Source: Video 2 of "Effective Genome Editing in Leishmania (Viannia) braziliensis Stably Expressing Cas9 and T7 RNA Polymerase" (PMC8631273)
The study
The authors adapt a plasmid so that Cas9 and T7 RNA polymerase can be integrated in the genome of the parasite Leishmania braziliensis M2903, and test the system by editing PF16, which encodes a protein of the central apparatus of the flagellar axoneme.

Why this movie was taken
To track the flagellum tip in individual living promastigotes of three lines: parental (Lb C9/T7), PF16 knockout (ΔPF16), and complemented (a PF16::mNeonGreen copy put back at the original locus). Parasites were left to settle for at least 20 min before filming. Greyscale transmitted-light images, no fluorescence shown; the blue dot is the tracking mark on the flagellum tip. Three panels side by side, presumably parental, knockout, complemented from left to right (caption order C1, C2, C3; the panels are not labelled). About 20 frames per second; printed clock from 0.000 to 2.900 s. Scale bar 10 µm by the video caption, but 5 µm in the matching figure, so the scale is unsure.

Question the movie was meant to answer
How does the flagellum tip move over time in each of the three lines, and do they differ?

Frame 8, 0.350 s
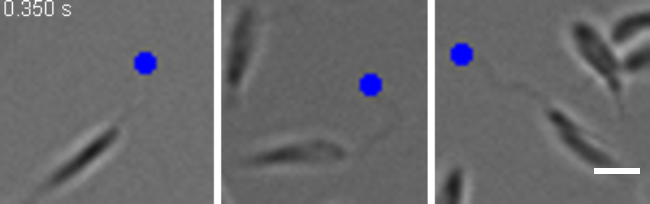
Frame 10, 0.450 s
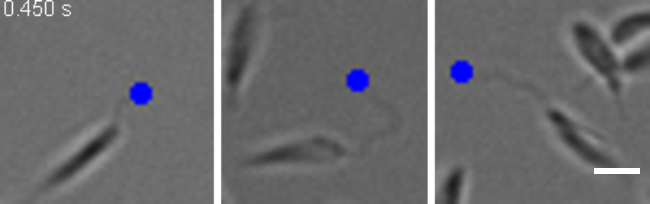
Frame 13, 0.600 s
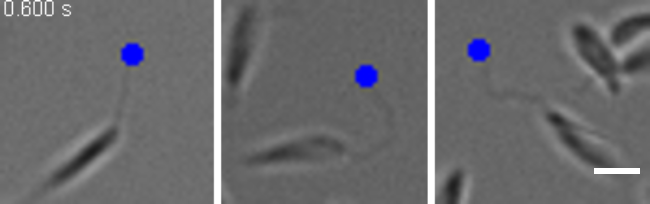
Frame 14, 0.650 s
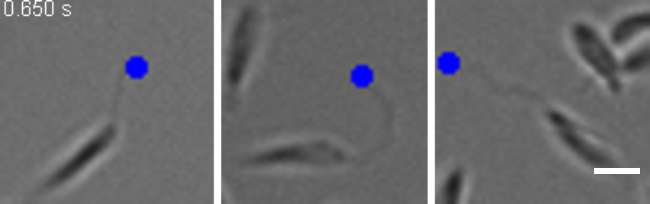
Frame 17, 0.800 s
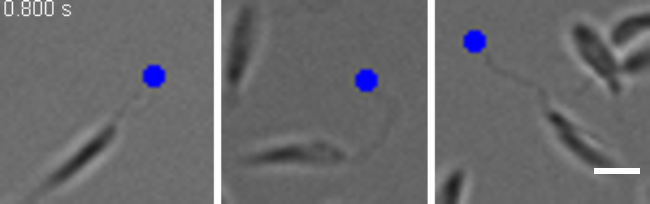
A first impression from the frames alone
The knockout's main bend repeatedly shifts from near the base to farther out: a possible slow base-to-tip remnant of beating. Seen: three times the one-sided turn starts close to the cell and is then found farther out while the tip barely moves. It is near the cell at 0.300 s and outer at 0.350 s, near the base at 0.650 s and outer by 0.700-0.850 s, and sharp beside the cell at 1.300 s, with a counter-curve behind it at 1.350 s, then outer from 1.400 to 1.550 s. The last episode is spread over several frames. Two of the three clearly begin when the body looks slim or tilted (0.300 and 1.300 s). Known from the notes' source: L. mexicana has a slower base-to-tip beat at about 5 Hz besides the fast tip-to-base beat. Inference: losing PF16 may abolish the fast switching beat yet leave a slow, one-sided bend displacement starting at the base. The notes list these shapes separately as non-directional reshaping. The complemented bends appear to shift the opposite way. Return shifts toward the base, body roll or aliasing could also give this pattern.

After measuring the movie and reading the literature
Mutant flagellum's slow bends show no outward beat
In the single filmed parasite lacking PF16 the flagellum still reshapes itself slowly, but its bend jumps outward and then tends to drift back toward the cell, so an outward-travelling remnant beat is not supported, and the inward tendency itself is only suggestive.

Limits first: this is one knockout cell, filmed for three seconds at 20 frames per second, and the test of direction is only borderline. High-speed films of many cells, which the question needs, do not exist here; Video 1 has two seconds between frames.

The first reader saw the bend near the cell and then farther out while the tip hardly moved, and proposed a slow base-to-tip remnant of beating. I traced the shaft in all 59 frames.

The flagellum does reshape. Bend position varies by 0.015 of flagellar length in a quiet stretch and by 0.2-0.4 elsewhere. Large outward steps are real: 8 of them, for example from 0.31 to 0.71 between frames 6 and 7. But they are abrupt, and at 3 of 4 that I examined the inner and outer bends are visible together, one fading as the other strengthens. Skipped frames made this look like travel.

Between jumps, inward steps outnumber outward ones, 31 to 21 by one measure and 34 to 19 by another. All five linked outer-bend tracks slope inward, although one of three inner tracks slopes outward. The direction statistic is negative in nine of nine variants, whereas simulated base-to-tip waves give strongly positive values. This speaks against the reader's beat. It does not establish an inward wave: the value is about a fifth of that from a clean wave, significance is lost with longer blocks, no part of the movie is significant alone, and run counts do not beat chance. Directionless flexing remains possible.

Aliasing of a beat near 20 Hz is unlikely but not excluded. The knockout keeps 0.56 of its curvature pattern from one frame to the next, against 0.24 and 0.00 in the two motile cells. Body rocking may contribute: three of five jumps fall when the cell's front is lowest, two do not. Whether dynein drives the motion, and whether the tip is stuck, is untested.

Figure 7 of the source paper plots residual tip speed and tip tracks, not shaft shape. The nearest known result is in L. mexicana: ΔPF16 flagella described as paralysed with occasional low-frequency actuation of parts of the flagellum, although another study says PF16 is needed for any movement. Slow residual bending is thus a known kind of behaviour, here seen in one L. braziliensis cell. What remains unreported, as far as I found, is a weak inward tendency, too uncertain to build on.

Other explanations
1. Slow base-to-tip remnant beat (first reader). For: 8 large outward steps, one outward elbow run (15-19), one inner track sloping outward (18-29). Against: 0 of 5 outer-bend tracks slope outward; 3 of 4 examined jumps show coexisting bends; the statistic is negative in 9 of 9 variants, whereas simulated base-to-tip waves give +0.50 and +0.68; no 5 Hz peak in broad spectra (24). A regular 5 Hz outward beat is excluded for this cell; an outward snap shorter than 50 ms is not. About 0.07.

2. Aliasing of a beat near 20 Hz. For: the normal tip-to-base beat is 20-25 Hz and sampling is 20 fps. Against: it must stay locked near 20 Hz through a nearly still stretch (45-52), and the two motile cells show little persistence. About 0.08.

3. Body rocking or roll, or a stuck tip, reshaping the shaft passively. For: the tip is nearly fixed; 3 of 5 jumps fall when the front end is lowest. Against: 2 of 5 do not, and overall correlation is nil. Out-of-plane motion and tethering were not testable. About 0.15.

4. Directionless random flexing. This is a form of the best explanation and is not excluded: run counts give p = 0.07-0.31 and long blocks p = 0.06-0.14.

5. Tracing noise: negligible for the jumps (s.d. 0.015).

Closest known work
Nearest: PMC12233823 (opened in passages), L. mexicana: ΔIC140 and ΔPF16 grouped as curled-up paralysed flagella "showing only occasional low-frequency actuation of parts of the flagellum". Same: slow partial residual movement without PF16. Left as new: another species, and a weak inward tendency of the bend in one cell, for which I found no statement in the passages read.

PMC11148470 (opened), L. mexicana: beat types classified from kymographs; PF16 called necessary for any flagellum movement. Differs: this cell moves.

PMC7595685 (opened): ~5 Hz base-to-tip and 20-25 Hz tip-to-base beats; ΔHydin and ΔIC140 keep a polarised static curl; ΔPF16 named among paralysed mutants that often curl. Same: one-sided bend. Differs: static.

PMC6615630 (opened): ΔPF16 paralysed, 14% curled.
PMC12637542 (opened): parental "slow aperiodic flagellar motion"; ΔPF16 a paralysed control.
PMC5733176 (opened): L. donovani ΔPF16 loses motility.
PMC5451818 (opened): passages found cover PF16 tagging only.
PMC2048497 (opened): central-pair defects and motility loss in T. brucei.
PMC7005269 (abstract only): Chlamydomonas central-apparatus mutants can beat under high pressure.

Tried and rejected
Unconstrained shortest-path tracing cut corners; replaced (17, 19, 28). The curvature centroid was uninformative: 27 steps inward, 24 outward (23). A trace-free polar elbow measure saturated at ±51 degrees and agreed only moderately with the traces (rho about 0.4), so there is no independent confirmation of the traces beyond the overlays. The half-turn position gave 26 inward and 14 outward steps, but large outward steps (over 0.15) outnumbered large inward ones 5 to 1 (23), as jumps would give. Spectra are broad, about 0.3-2 Hz (24). Elbow-step skew (1.13) has no interval because that bootstrap failed (28, 32, 33). Run counts against a time-reversible null were not significant (38). Control shafts were used only for persistence.

